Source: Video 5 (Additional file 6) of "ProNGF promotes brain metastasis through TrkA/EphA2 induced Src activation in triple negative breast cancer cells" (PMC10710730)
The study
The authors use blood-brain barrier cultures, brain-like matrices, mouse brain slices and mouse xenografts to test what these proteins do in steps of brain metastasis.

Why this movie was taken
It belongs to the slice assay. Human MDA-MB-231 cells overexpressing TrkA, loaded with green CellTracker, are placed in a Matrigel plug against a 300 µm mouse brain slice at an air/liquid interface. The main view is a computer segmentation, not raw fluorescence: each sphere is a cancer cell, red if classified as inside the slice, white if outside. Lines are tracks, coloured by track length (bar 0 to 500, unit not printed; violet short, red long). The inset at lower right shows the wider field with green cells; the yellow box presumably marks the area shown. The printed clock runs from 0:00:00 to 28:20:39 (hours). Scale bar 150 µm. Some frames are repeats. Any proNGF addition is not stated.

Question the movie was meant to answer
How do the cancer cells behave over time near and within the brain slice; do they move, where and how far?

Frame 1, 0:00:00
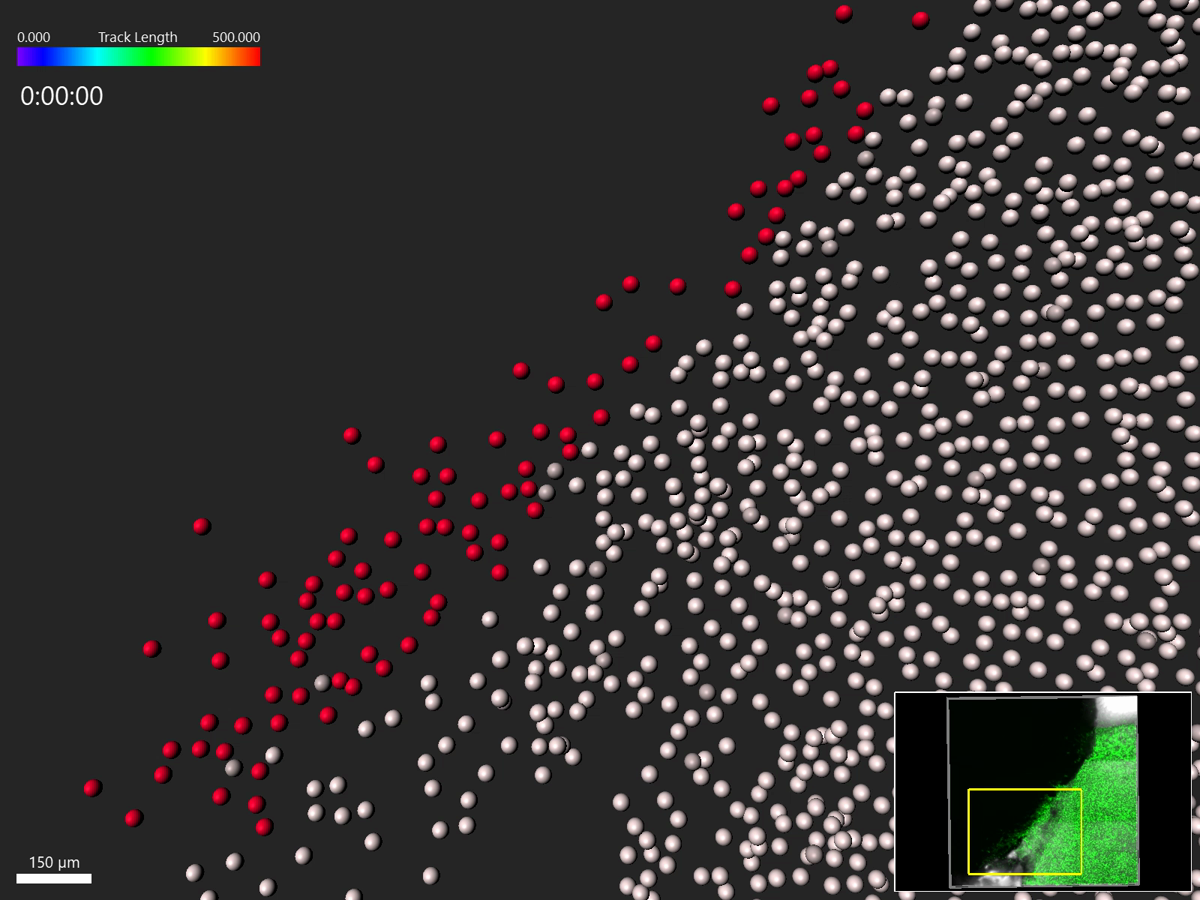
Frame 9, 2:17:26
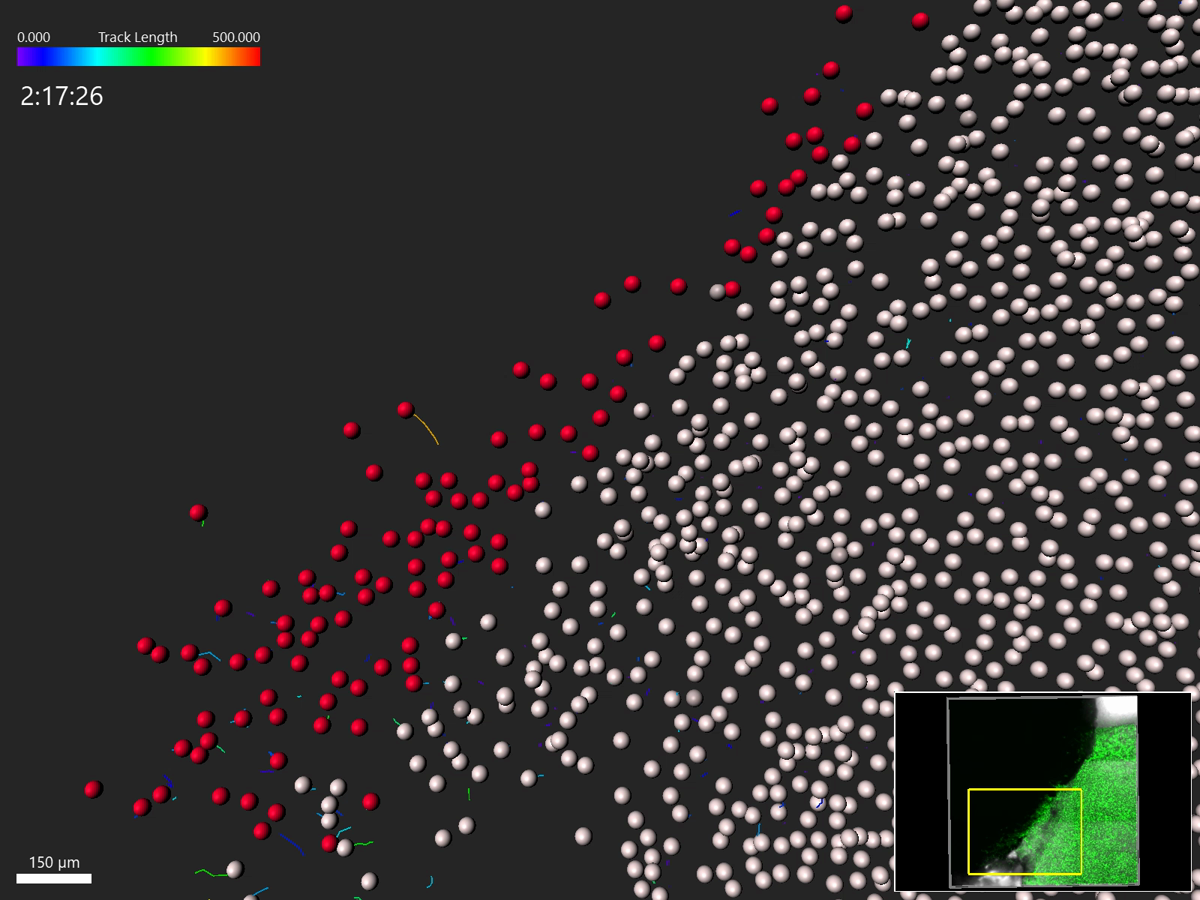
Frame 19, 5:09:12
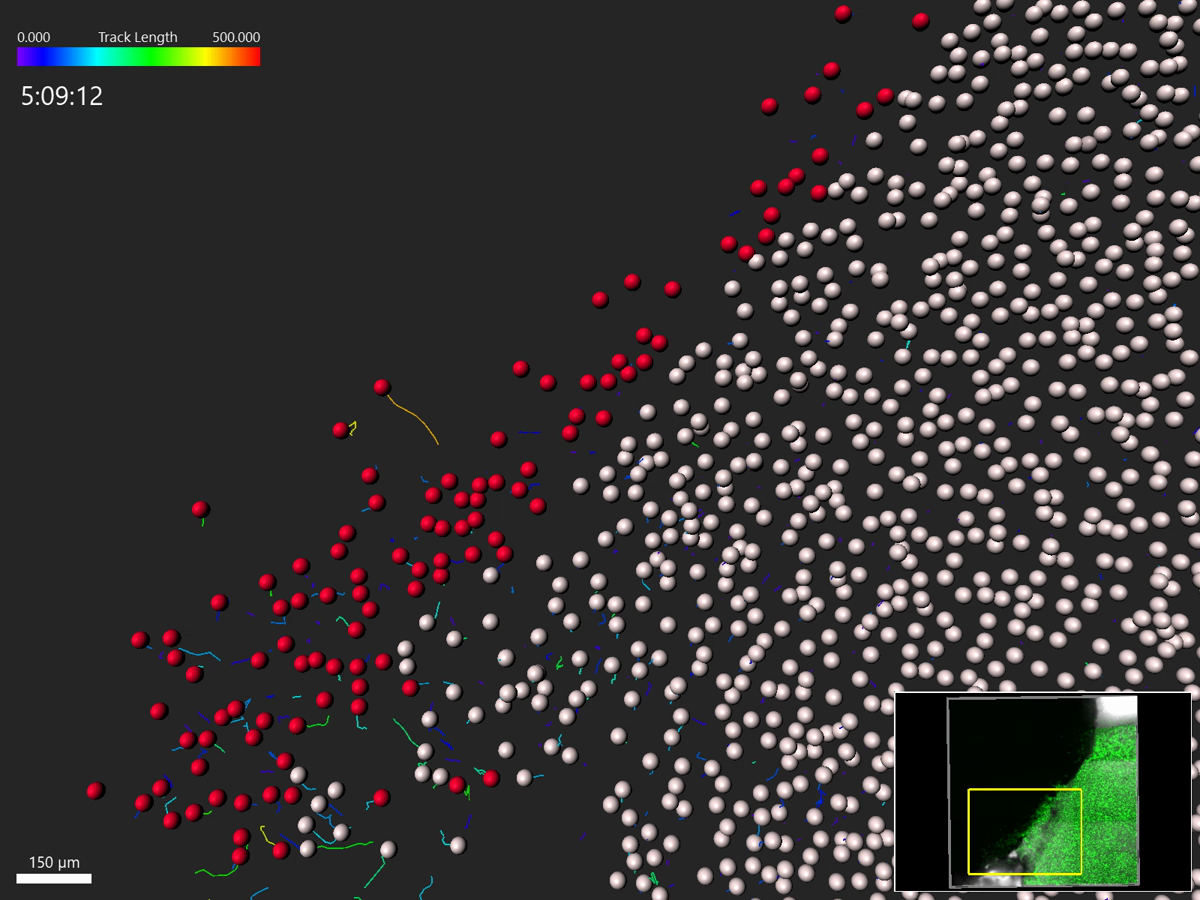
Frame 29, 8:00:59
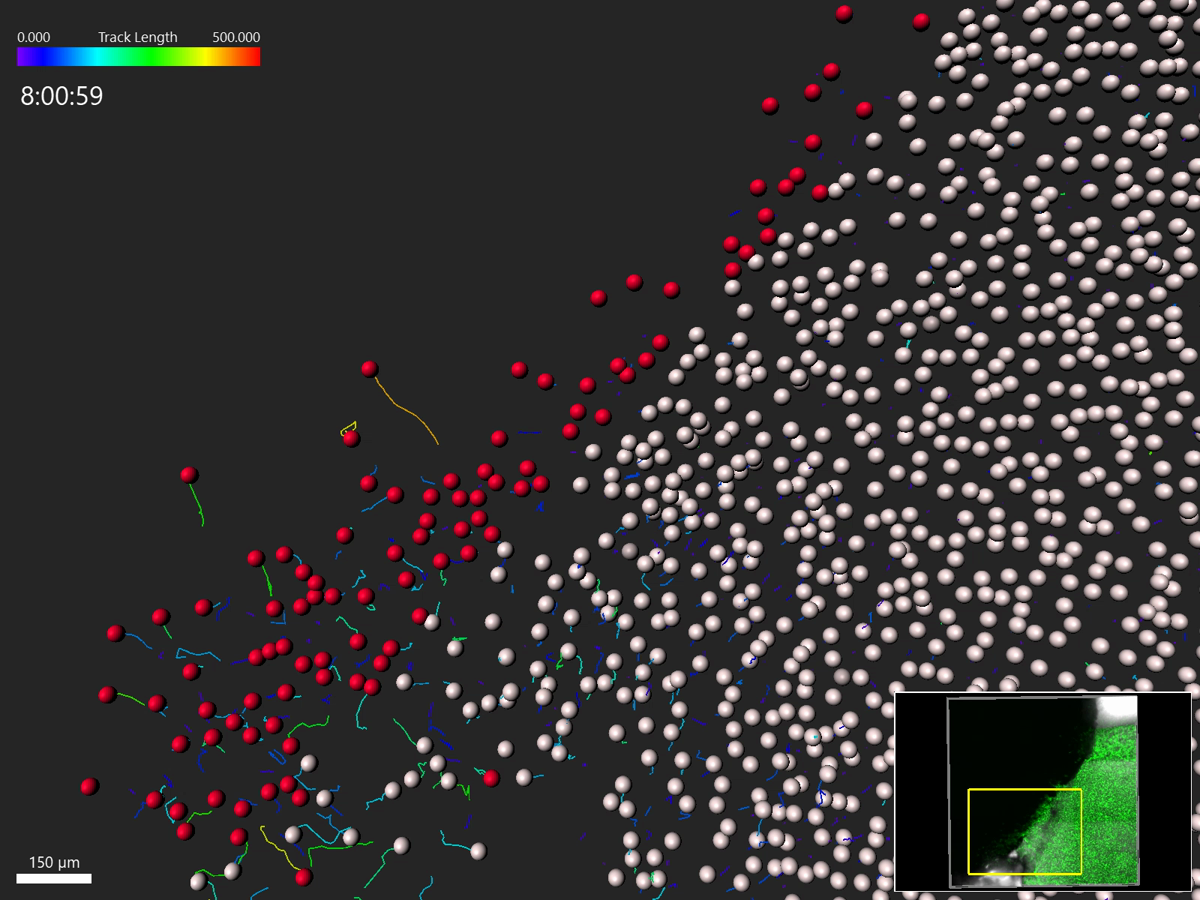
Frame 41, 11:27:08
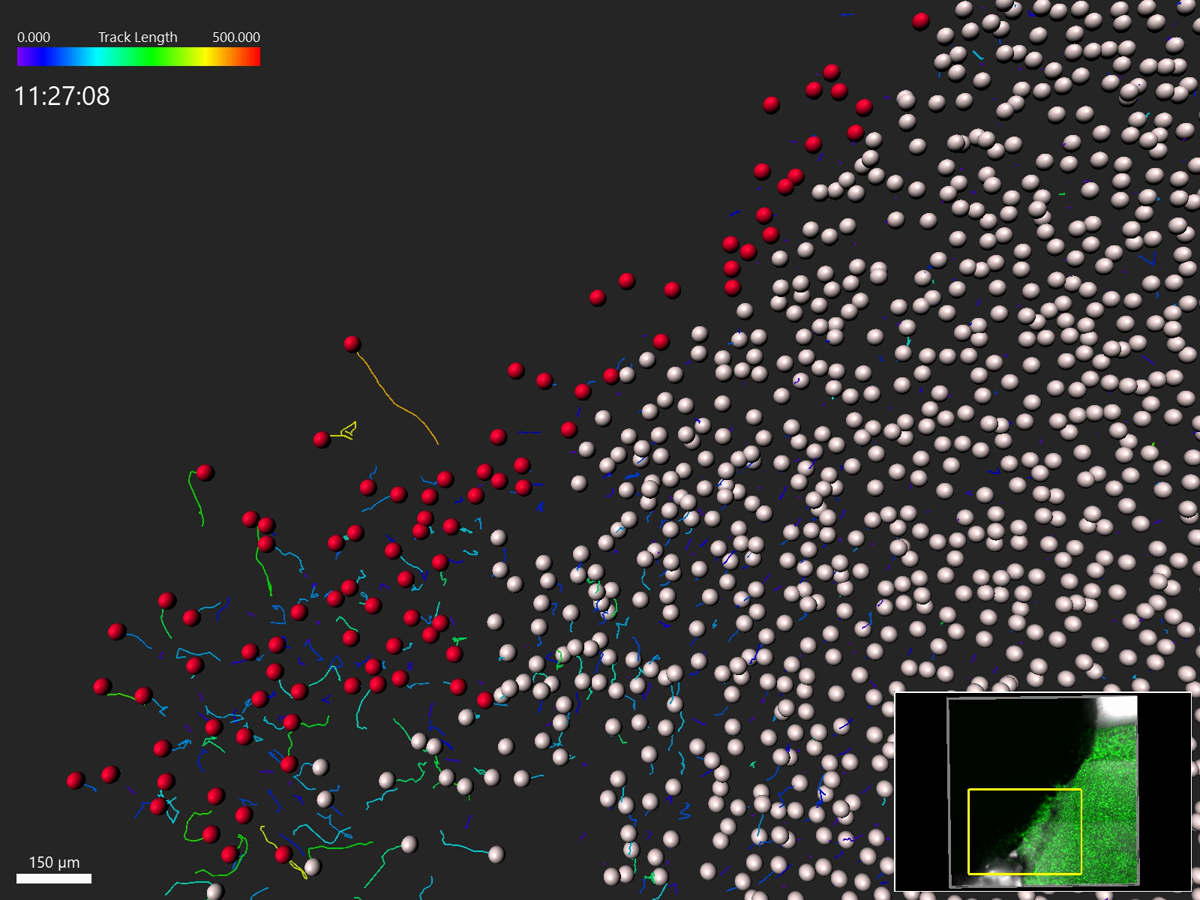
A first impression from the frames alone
Plug-face creep stays near-constant for a day while single-cell motility runs down. Seen: per the notes, the lower plug face moves about 9–12 µm in each interval from about 2 h to 26 h, roughly 2.5–3.5 µm/h, with neighbours sharing a heading. Over the same period, mean movement of detected lower-slice cells falls from about 8–10 to 4 µm/h and the pioneer stops. Inference: if cell traction by the same motile population pulled the gel, the creep should slow with motility. Simple elastic or poroelastic relaxation of the gel should also decay. A near-steady rate fits better with viscous flow, capillary wetting of the slice edge at the air/liquid interface, or steady pulling or retraction by host tissue. Part of apparent 'invasion' near the face could then be passive carriage. Stage drift alone is unlikely because the deep plug and upper margin stay nearly still.

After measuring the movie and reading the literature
Gel's steady creep hides a change of direction
The cell-filled gel beside one brain slice does not creep steadily in one direction: its early slide along the slice edge dies away in about half a day while its lower tip turns and keeps moving toward the slice side, as many cancer cells in the slice slow down.

No bead, cell-free, fixed-slice or inhibitor control exists for this movie, and no second plug, so every cause below is untested. What follows describes one plug.

The first reader saw a plug face creeping at constant speed for a day while slice cells ran down, and argued against cell traction and gel relaxation. I tracked about 700 spheres over 51 real time points.

Both speed trends are there. The lower face has windowed medians of 2.65-4.0 µm/h without a trend (37-42 tracks per window). Slice cells fall on average from 8.6-9.1 to 3.4 µm/h; 11 of 14 scored long tracks slow.

Constant speed hides a change of direction. Ten of 42 face tracks go left in the first 6 h, 35 of 40 in the last 5 h. Cells just behind do not creep steadily: 24 of 26 long tracks slow, 20 by more than half, with time constants of 9-13 h. At the face, 34 of 42 tracks early and 34 of 40 late have a slice-ward part, and the front half speeds up from 3.3 to 5.0 µm/h. I read this as a dying plug-wide slide plus a persistent advance of the tip.

One count goes against me. Among the few face tracks of 35 points or more, 9 of 10 are slower late and 6 of 13 go slice-ward late. Acceleration of leading tracks is also mixed: 7 of 11 faster overall. I have lowered my probabilities.

The inset shows a translucent wedge beside the lower face. Late advance is fastest in those rows, 1.8-3.9 against 0.4-1.3 µm/h above, on few tracks, and edge markers move into it. Registration of the inset gives other timing. Gap filling is therefore an inference. Still landmarks exclude stage drift as the cause.

The argument against traction does not hold: slowing was measured in slice cells, whereas face cells keep 1.6-2.0 µm/h of motion after local flow is removed, though shear or linking error may add to it. Relaxation is supported behind the face. The reader is right that part of displacement at the face is shared carriage (mean cosine 0.7-0.8); slice cells show little.

The paper shows endpoint areas only (Fig 4, S6). The nearest opened work, PMC7854660, reports matrix moved with embedded cells. New is only this combination. I rate it a modest caution for the assay.

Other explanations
A. One steady viscous creep or wetting of face and gel behind (first reader). For: face windowed speed 2.65-4.0 µm/h without trend. Against: 35 of 40 face tracks go left late versus 10 of 42 early; behind the face 24 of 26 slow. As sole explanation 0.08. Wetting as the drive of component (2): 0.2, untested.

B. Cell-driven motion at the tip. For: motion left after local affine flow is removed stays 1.8, 1.7, 1.9, 2.0, 1.6 µm/h at the face, against 0.4-0.65 deep; front half speeds up. Against: residual may be shear or linking error in a sparse area; long face tracks mostly slow (9 of 10). As main drive of (2): 0.35. Enough to undo the reader's argument against traction, which assumes that the slowing slice cells stand for the face cells.

C. Pull or settling of host tissue. For: bright-spot inset feature shifts about 15 µm left and transiently 20 µm down, so the corner is not static. Against: slice cells share little heading with neighbours (mean cosine -0.09 to 0.22); upper interface nearly still. 0.15.

D. Stage drift, seams, linking. For: whole-field residual of 0.2-0.5 µm/h; long and short tracks disagree at the face. Against: drift-subtracted, depth-graded, three linking radii agree, landmarks still. 0.07 for the whole pattern; larger for the exact face speed.

E. Slice slow-down from dye loss or depth loss: red detections fall 94 to 66 and label bleaches. Long-lived cells slow too (11 of 14), so not only that. Phototoxicity, tissue decline and trapping not separable.

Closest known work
Nearest opened: PMC7854660 (passages), time-varying matrix displacement around spheroids in collagen, contracted toward the spheroid. Same: embedded cells and matrix move together over time. Differs: no slice, no gap, no turn of heading in the passages read.

PMC6964905 (passages): cell traction in collagen-Matrigel, gel recoils after drugs. Same: cells can move such gels. Differs: single cells, 2 h.

PMC3824537 (passages): breast cancer 3D plug on brain slice, 96 h, endpoint score; plug movement not mentioned in passages.

PMC6301947 (passages): burst-like glioma speeds in slices; no day-long decline in passages.

PMC3137636 (passages): tracking of cells in 3D gels; 'drift' there means tracker drift, not gel flow.

PMC5018081 and PMC10022679 (abstracts only): drift correction of explant tracks and 3D movies.

Left as new: only the combination in this assay, an along-edge slide that decays while the plug tip keeps advancing. Ten limited title/abstract searches found no match.

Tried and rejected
Whole-field drift as the cause: rejected. Linking radius: 7, 10, 14 px agree. Survivor bias as the sole cause of slice slow-down: rejected. Constant velocity: clearly worst at the face in x and behind in both axes, but best for the upper face in y. Front thinning: counts stay 39-48, no density drop. Inset timing of gel versus cells: inconclusive. Per-track count on long face tracks: went against persistence (6 of 13 slice-ward), so the persistence claim now rests on windowed tracks and its probability was lowered. First inset script failed part-way and was rerun.

